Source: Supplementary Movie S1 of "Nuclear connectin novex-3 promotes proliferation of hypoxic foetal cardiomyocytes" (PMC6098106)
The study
The authors examine novex-3, a short splice variant (about 650 kDa) of the giant sarcomeric protein connectin (titin), in cardiomyocytes from foetal mouse hearts. They ask where in the cell it is found and whether it has any role in proliferation.

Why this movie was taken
To follow a novex-3 fragment in living foetal cardiomyocytes over the cell cycle. Primary ventricular cells (E16 according to the matching figure) were transduced with baculovirus to express novex-3-Nterm (connectin exons 1 to 6, about 33 kDa) tagged with EGFP, plus sarcomeric α-actinin-mCherry as a cardiomyocyte marker. This file shows only the GFP channel (green = the tagged fragment), in a single panel; α-actinin and bright field are not shown. Inverted fluorescence microscope, one frame every 28 min, 88 frames; printed clock in hours:minutes, 0:00 to 40:36. Scale bar 50 µm. The white arrow was added by the authors. The oxygen level for this recording is not stated.

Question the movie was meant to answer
Where in the cell is the tagged fragment at different stages of the cell cycle, and does its distribution change?

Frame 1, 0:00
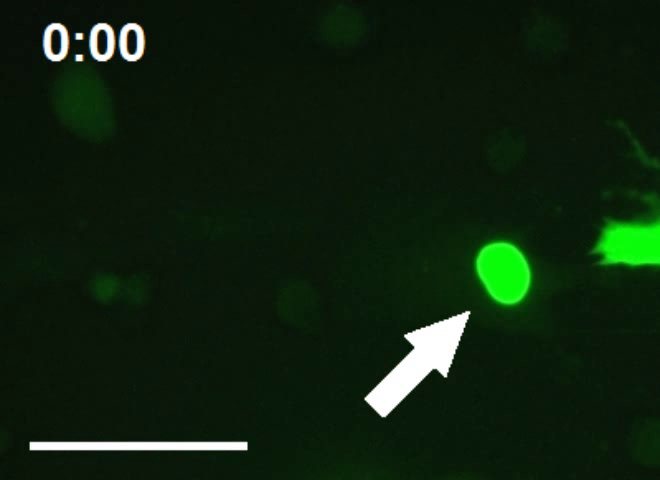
Foetal ventricular cardiomyocytes contract yet can still divide, a capacity mouse heart muscle largely loses soon after birth. Connectin normally anchors its N-terminus in the Z-disc and runs to the M-line as a molecular spring; novex-3 shares that N-terminus but is too short to span the half-sarcomere. The experiment asks whether its first six exons, tagged with EGFP, also occupy another compartment, and what happens to them when the nuclear envelope breaks down and re-forms at mitosis.

At the start, the arrowed cell holds nearly all its novex-3-Nterm in an interphase nucleus: a smooth, sharply bounded oval about 12 by 15 µm, with only a faint haze over the cytoplasm. The fusion, roughly 60 kDa, is near the size at which passive passage through nuclear pores becomes slow, so such strong enrichment suggests active import or binding inside the nucleus. Saturation hides any nucleolar or chromatin pattern, and the cell could be in G1, S or G2. The companion recordings of this field show striated α-actinin around this nucleus, so the cell is a cardiomyocyte.

A neighbour at the field edge instead carries intense signal through a ragged body with thin processes and is also α-actinin-positive, so distribution differs between cells. The dimmer ovals elsewhere match whole rounded, refractile cells in the companion bright-field recording, not nuclei of spread cells; their faint signal may be partly autofluorescence.

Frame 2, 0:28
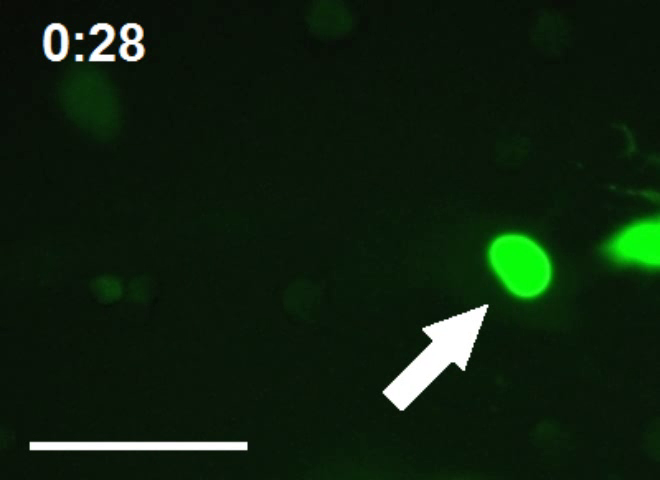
The arrowed cell keeps novex-3-Nterm in its nucleus, so the nuclear barrier is evidently still intact and the cell has not entered open mitosis. The signal remains a smooth oval with only a faint surrounding haze. Had the envelope broken down, a soluble fragment of this size should have spread through the cytoplasm within minutes. The fragment's retention fits continued import or nuclear binding, but cannot separate the two.

The nucleus has shifted about 4 µm toward the bright neighbour; about 1 µm of that is stage drift, leaving roughly 3 µm of real movement. The cytoskeleton may be carrying it within the cell, or the whole cell may be creeping. Its slightly larger, softer outline is not good evidence of G2 growth, because focus has probably changed and the signal is saturated.

The neighbour's ragged edge now looks smoother and its thin processes are rearranged, perhaps by remodelling or retraction, though defocus could contribute.

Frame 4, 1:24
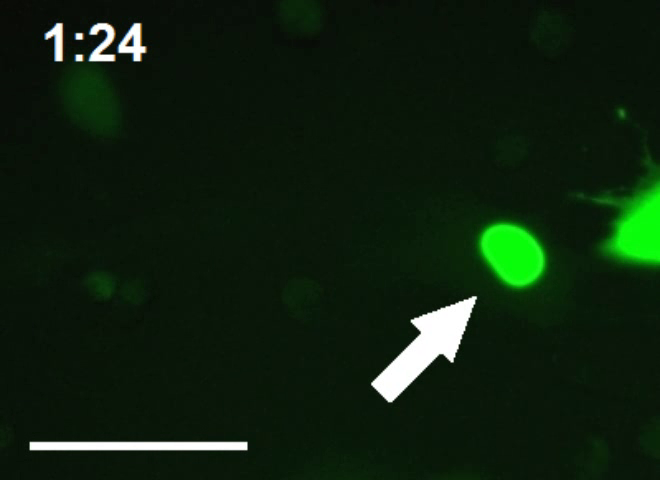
The arrowed cell is still in interphase, or at least has an intact nuclear barrier: novex-3-Nterm stays packed in one smooth oval with only a faint surrounding haze. Its apparent size changes back and forth with focus, giving no evidence of G2 swelling. Holding this gradient for nearly an hour again fits continued import or nuclear retention. The nucleus has drifted about 3 µm, now partly away from the bright neighbour, so its earlier shift looks more like wandering than directed approach. Motor pulling, contraction or cell creeping could each cause this.

The neighbour is more active: its body fills more of the field edge and a thin process reaches several micrometres farther toward the arrowed cell, probably through actin-driven protrusion or movement of the whole cell. Its jagged margin was sharp midway, so the smoothing noted at 0:28 was probably mostly defocus. One dim rounded cell has moved several micrometres while others barely moved, so it is probably only loosely attached; stage drift would have moved them all.

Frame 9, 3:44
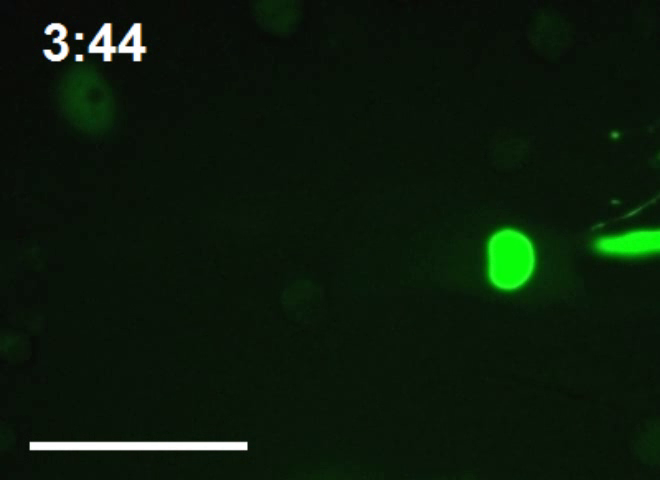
The arrowed cell still keeps novex-3-Nterm inside an intact nucleus, with no spread into the cytoplasm that would indicate envelope breakdown. The nucleus is being turned and deformed rather than carried away: its long axis has swung upright, its outline has narrowed and one side became indented by 2:48, while its centre moved only about 1 µm. Cytoskeletal or contractile forces probably press on it; nothing here marks a cell-cycle step.

A dimmer oval, now better focused, shows a persistent round dark spot. In the companion bright-field recording this oval is a whole unspread cell sitting alone on bare substrate, and the spot coincides with a smooth vacuole-like body, so it is not evidence about nucleoli; the cell is probably sick.

The bright neighbour draws its broad, ragged body into a tapered spindle, mostly by 2:20 to 2:48, leaving fine strands and separate bright puncta. This fits retraction and repolarisation, possibly with retraction fibres left on the substrate, although much of the cell is out of view. At 3:16 alone, a very bright, smooth dome shows at another field edge and is gone by 3:44; it is refractile and α-actinin-positive, so probably a rounded, loosely attached cardiomyocyte.

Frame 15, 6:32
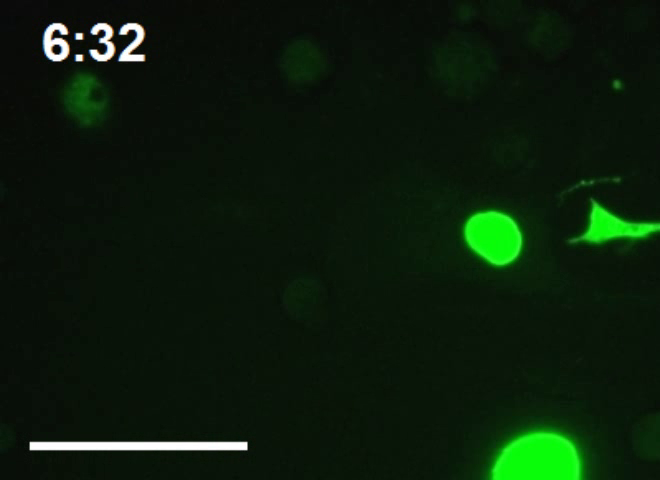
The arrowed cell remains in interphase, with novex-3-Nterm still confined to the nucleus. After about 4:40 the nucleus loses its indentation, tilts and travels about 6 µm away from the neighbour. Relief or redirection of cytoskeletal force probably explains this elastic rounding; it is not evidence of a cell-cycle step.

The isolated dim cell with the dark spot shrinks from about 100 to about 75 µm², turns rounder and brighter, and becomes coarsely granular; in the companion bright-field recording it changes from a flat oval to a strongly refractile ball. Its total signal hardly changes, so the same contents are being packed into a contracting cell, as in early death. It is not a nucleus condensing its chromatin.

The neighbour thins further, then by 6:32 spreads its tip into a pointed fan, probably renewed protrusion, while a beaded strand persists beside it.

A very bright, smooth dome about 20 µm wide enters the field edge between 6:04 and 6:32. It is refractile and rimmed with α-actinin in the companion recordings, so it is a rounded whole cell with fragment in its cytoplasm, probably detaching; it may be the cell glimpsed at 3:16.

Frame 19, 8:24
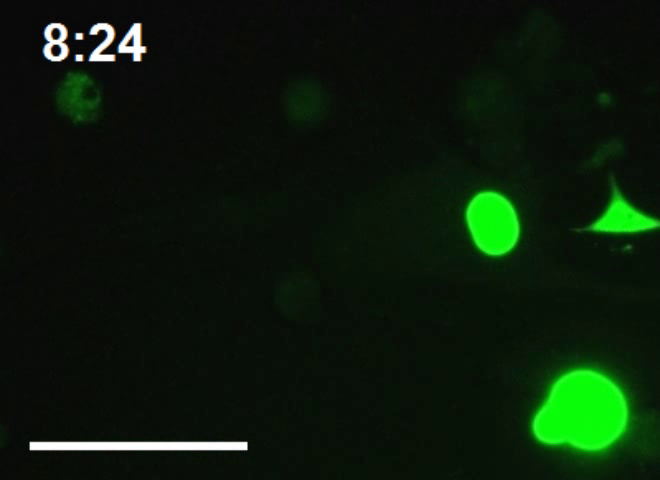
The arrowed cell stays in interphase, with novex-3-Nterm held in its nucleus. By 7:28 the side facing the neighbour is notched, by 7:56 it is smooth again, and the nucleus ends as an upright oval shifted about 3 µm. Such reversible denting again suggests local cytoskeletal or contractile load rather than preparation for division.

The very bright body proves highly mobile: assuming it is one object, it nearly leaves the field by 7:28, returns by 7:56 and is fully visible at 8:24, about 20 µm wide with a broad lobe on one side. Moving more than 20 µm in a single interval while changing shape makes it almost certainly a rounded, loosely attached whole cell, not a glare-enlarged nucleus. The lobe is probably a pressure-driven bleb; amoeboid motility, stress or early death could all produce it. Its unequal size and the lack of a furrow sequence give little support for cytokinesis.

The neighbour briefly withdraws its trailing extension and settles into a tensed triangle, with fragment throughout its visible body. The isolated granular cell stays contracted and keeps its vacuole-like void.

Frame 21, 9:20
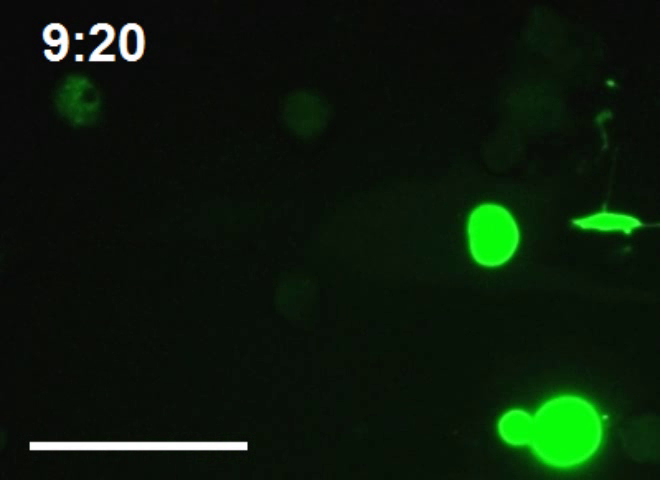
The rounded, highly mobile cell now carries a nearly spherical lobe, about 8 µm across, joined to its body by a narrowed neck. The body has moved about 7 µm and looks smaller, probably because some of its volume now lies in the lobe, though glare blurs its true size. Ordinary blebs in other cells retract within minutes, so if this is one lasting lobe, the cortex beneath it has probably failed to reassemble, as in stressed or dying cells. Repeated blebbing between frames would look similar, and this unequal neck is weak evidence for cytokinesis.

The neighbour collapses from a triangle into a spindle about 16 by 4 µm, tethered by fine threads, as expected when adhesions release and tension draws the body in. No nucleus shows, so this may be only part of a cell.

The arrowed cell stays in interphase: novex-3-Nterm remains nuclear, the nucleus shifts 2 to 3 µm, and the broad faint haze beside it is probably its still-spread cytoplasm.

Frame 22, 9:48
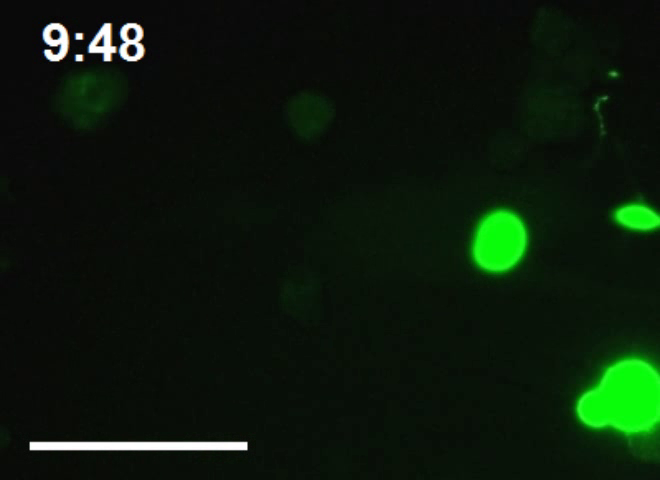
The isolated granular cell appears to burst. Its compact 10 µm body becomes a dimmer oval about 16 µm wide within one interval, and the companion bright-field recording shows why: the refractile ball has become a swollen, vacuolated body with a clear blister on one side, and the faint signal extends into that blister. Its summed signal falls by about a fifth. This fits failure of the plasma membrane in a dying cell rather than nuclear envelope breakdown at mitosis.

The rounded cell travels about 17 µm with its lobe, still roughly 8 µm across, trailing on the far side from its movement. The neck looks broader, which argues further against cytokinesis; the lobe is probably being partly reabsorbed, or simply viewed from another angle.

The neighbour shifts about 9 µm out of the field, becoming thicker and smoother, probably after releasing adhesions. The beaded strand stays behind, supporting a retraction fibre.

The arrowed cell remains in interphase, its nucleus tilting and drifting about 2 µm with novex-3-Nterm retained.

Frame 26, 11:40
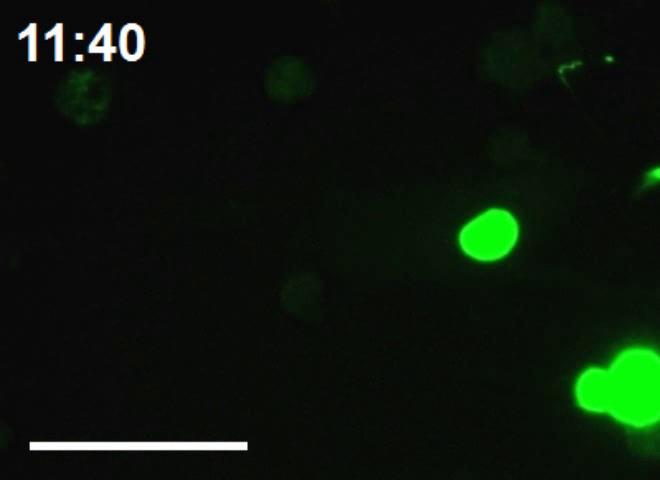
The isolated granular cell keeps losing its contents: its summed signal falls to about half the 9:20 level by 11:12 to 11:40, leaving a granular body about 13 µm wide with several dark voids. In the companion bright-field recording the voids sit among vacuoles and a bright inclusion, and the cell stays swollen and unattached. Leakage through a failed plasma membrane, after the contraction and blistering, fits lytic death; bleaching could add to the fading. Neither daughter nuclei nor a return to shape follows.

The arrowed cell remains in interphase. Its nucleus turns steadily and flattens on one side while moving about 3 µm, keeping the fragment inside.

The rounded cell largely stops travelling, yet its lobe persists and alternately broadens and narrows at its base. Fluctuating cortical blebbing fits this better than cytokinesis, which would progressively constrict the neck.

A clump of dim rounded cells shifts by 10 to 15 µm, and the beaded strand beside it bends and travels too, so the strand is probably caught on those moving cells rather than wholly attached to the substrate.

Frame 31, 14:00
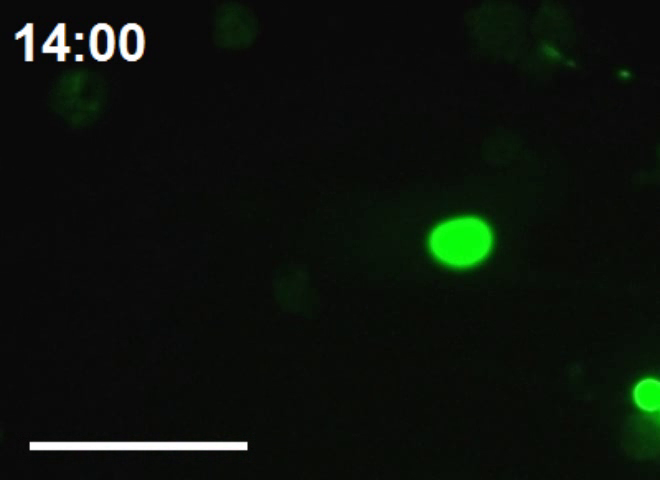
The arrowed cell is still in interphase: novex-3-Nterm stays inside its nucleus, which drifts about 7 µm away from the neighbour. One side becomes shallowly dented at 12:36 and again at 13:32, so cytoskeletal or contractile load probably continues. The smoother outline at 14:00 coincides with softer focus and may not be real relaxation.

The rounded cell keeps reshaping its lobe, from narrow-necked at 12:08 to broadly joined by 13:04 and drawn out at 13:32. By 14:00 only a sphere about 8 µm across remains at the field edge. It matches the lobe's size, so the body has probably moved out of view with the lobe trailing, although a pinched-off bleb is possible. The neck's rewidening again argues against cytokinesis.

The neighbour thins and is essentially gone from view by 14:00. A dim rounded cell travels about 17 µm; it sits refractile on top of the spread cells, so it is probably carried or rolling rather than crawling. The burst granular cell barely moves and keeps its dark voids.

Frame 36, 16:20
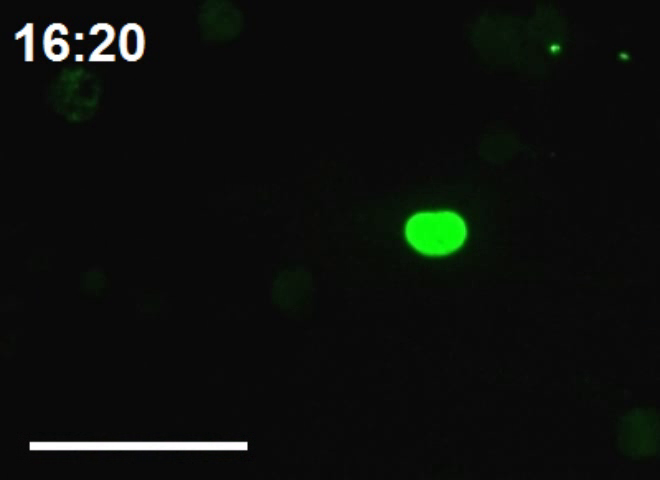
The arrowed cell is still in interphase, with novex-3-Nterm confined to the nucleus; the broad blur at 15:52 affects the whole field and is not leakage. The nucleus drifts about 6 µm, mostly after 14:56, and the side that was dented earlier folds in at 14:56, eases, then is notched again at 16:20. The two lobes stay broadly joined, so this fits recurring mechanical load, not nuclear division. A tiny dark fleck at 16:20 may be part of a nucleolus just escaping saturation.

The rounded cell leaves by about 15:24. Its sphere grows to roughly 10 µm at 14:28 before going, so the bleb was probably still being inflated. The faint glow beside it persists as a separate dim rounded cell.

The beaded strand bends by 15:24 and is a single punctum by 16:20. It probably recoiled or was taken up by the cells around it, though it could be seen end-on.

The burst granular cell keeps its coarse granules and voids.

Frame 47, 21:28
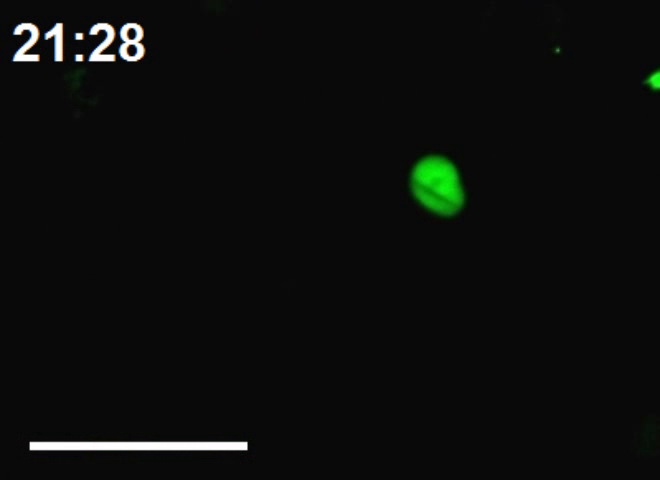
The arrowed cell stays in interphase, with novex-3-Nterm still nuclear. Every cell dims together between 17:16 and 17:44, and α-actinin dims in the same step in the companion recording, so a change in acquisition, not fragment loss, relieves the saturation. A dark central patch now shows inside the nucleus, probably a nucleolus, suggesting that the fragment fills the nucleoplasm but is excluded there. The slower fading afterwards could be bleaching, turnover or focus.

The nucleus travels steadily about 11 µm, up to 2 µm of it stage drift, and rotates by about 60 degrees. Its dent turns with it, so this part of the envelope is probably persistently weak or folded, rather than being pressed by a fixed external load. By 21:28 a straight dark band crosses it. An envelope crease or a cytoskeletal cable lying across the nucleus could make it; a metaphase plate excluding released fragment would look similar, but the labelled body keeps its nuclear size, about 12 by 14 µm, instead of expanding to fill the cell. Two daughter nuclei would overturn this.

A bright cell reappears at the field edge and extends a pointed tip by 21:28, probably protruding; its identity is uncertain.

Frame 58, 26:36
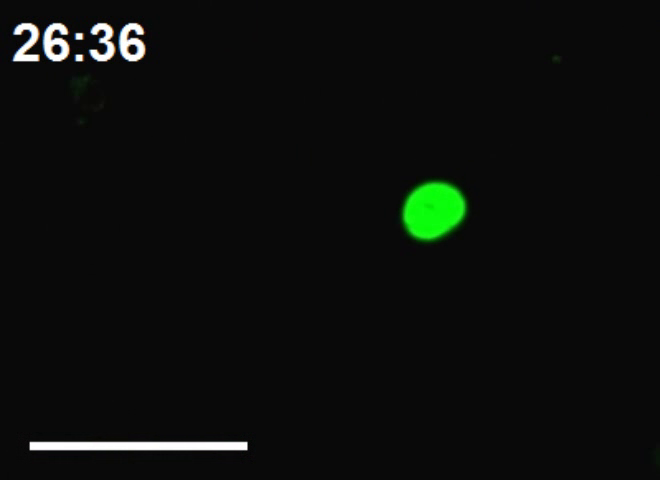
The arrowed cell stays in interphase, but something slides across its nucleus. The dark band lies toward one edge at 21:28, crosses the middle at 22:24, reaches the opposite edge by 24:16 and is gone by 25:40, while the probable nucleolus remains inside. From about 23:20 the band nearly holds its place as the nucleus moves on, roughly 6 µm over the whole interval. A stiff cytoskeletal cable, probably a myofibril, therefore seems to groove the nucleus: in the companion recording a thin α-actinin strand continues in line with the band where it leaves the nucleus, from 22:24 to 24:44. A fixed envelope crease would have travelled with the nucleus. A metaphase plate is very unlikely: no daughter nuclei follow.

Novex-3-Nterm signal then saturates again, first on one side of the band. The nucleus probably thickens as the load slips off, though accumulation or focus could contribute. The nucleolar mark shrinks, but saturation may hide it, so this is not evidence of prophase.

The bright edge cell withdraws its tip, returns rounded around 24:16, then leaves, consistent with continued motility.

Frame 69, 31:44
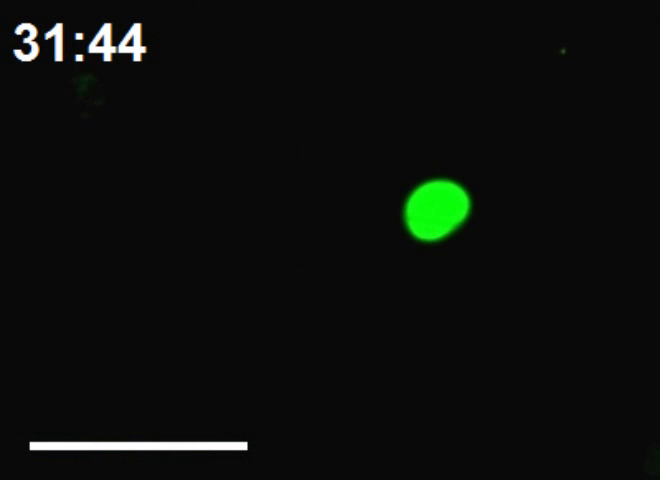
The arrowed cell stays in interphase and has become mechanically quiet: its nucleus keeps novex-3-Nterm and ends only about 1 µm from where it began five hours ago, after its earlier long wandering. Migration or cytoskeletal pulling has probably eased, or opposing forces now balance.

The last nucleolar mark is gone by 27:32. Nucleoli do disassemble in prophase, but envelope breakdown would normally follow within an hour or so, and the fragment remains confined for four more hours. Saturation therefore most likely hides the nucleolus, and it could equally mask slow import of more fragment. The slight increase in apparent size, under 1 µm, is too small to count as G2 growth.

One side of the nucleus stays flattened, with a slight notch at 28:28. A very faint line near that side at 30:48 and 31:44 may be a groove returning under renewed cytoskeletal load, though the contrast is marginal. The faint granular remains of the burst cell hardly change.

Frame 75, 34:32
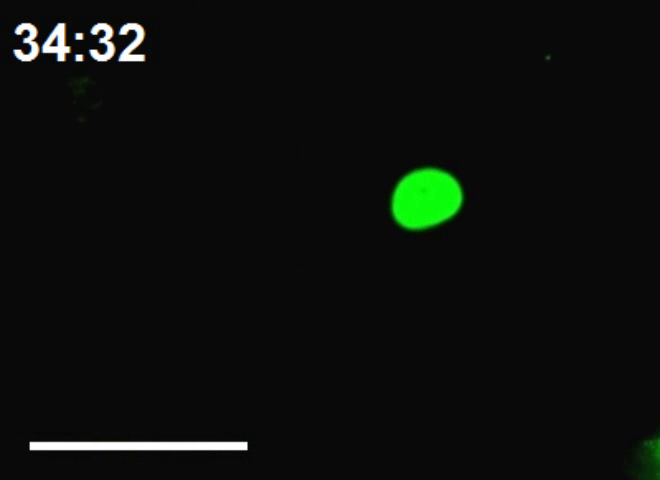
The arrowed cell remains in interphase, with novex-3-Nterm confined to the nucleus, and its probable nucleolus shows again. A small dark spot appears faintly at 33:36, is clearest at 34:04 and persists at 34:32. This supports saturation rather than prophase disassembly as the reason it vanished at 27:32.

The nucleus also broadens slightly along its long axis, from about 16 to 17 µm over the last hour, even though sharper focus should make it look smaller. Flattening as the cell spreads would explain both changes, because a thinner nucleus emits less fluorescence along the optical path. G2 growth could add to the broadening, but projected area cannot show volume, and refocusing alone could reveal the spot.

The faint groove and notch show mainly in the softer views and are gone by 33:36, so renewed load was brief at most. The nucleus drifts about 3.5 µm. A labelled cell of unknown identity pushes a ragged margin into view at 34:32, probably by migration or protrusion.

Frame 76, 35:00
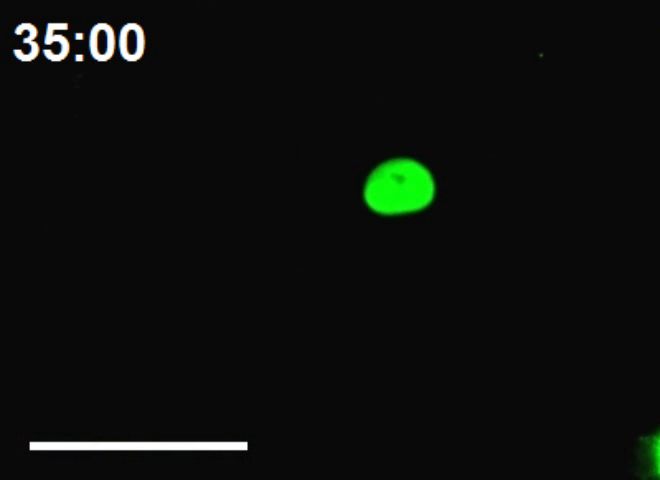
The arrowed cell is still in interphase, but its mechanical quiet has ended: the nucleus moves about 7 µm in a single interval, away from the cell at the field edge. The small punctum and the faint granular cell shift about 1.5 µm the same way, so part of this is probably stage drift. The remaining 5 µm or so suggests cytoskeletal pulling or migration of the whole cell.

Novex-3-Nterm stays sharply confined, so the nuclear barrier holds. The nucleus keeps its length of about 16 µm but narrows by about 1 µm and flattens along one side. Its leading flank dims, as if thinned or tilted, rather than losing fragment into the cytoplasm. The probable nucleolus now shows as a larger, irregular void, which further weakens prophase disassembly as the reason it vanished earlier. The granular cell also fades almost completely, so lower exposure or a focus change could contribute to both the dim flank and the clearer void.

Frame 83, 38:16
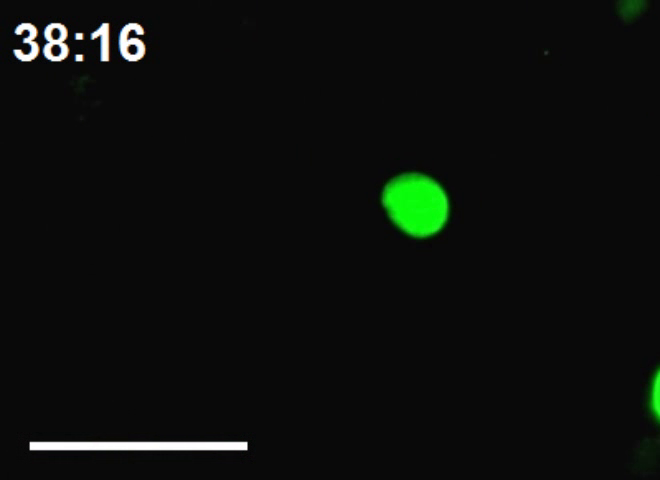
The arrowed cell still holds novex-3-Nterm inside a closed nuclear boundary, but its nucleus is changing shape again. The nucleolus-like void stays visible and grows a narrow arm toward one side by 36:24. By 37:20 that side has become a dim cap meeting the saturated part at a sharp border. The cap stays within the smooth nuclear outline, so the fragment has probably not leaked; compression, folding or tilt has more likely thinned that region. A refractile body lying over and then beside the nucleus in the companion bright-field recording may be what presses on it.

By 38:16 the cap has shrunk to a rim and the void is hidden. The nucleus has turned and gone from a half-dome about 17 by 13 µm to a rounder body about 16 by 13.5 µm, moving nearly 6 µm, of which about 2 µm is stage drift. Release of mechanical load fits best. Early prophase rounding is possible, but only spread of the fragment through the whole cell would show envelope breakdown.

The ragged cell fades and withdraws. Two bright, smooth bodies enter view by 37:20, probably nuclei or rounded cells; nothing shows that they are sisters.

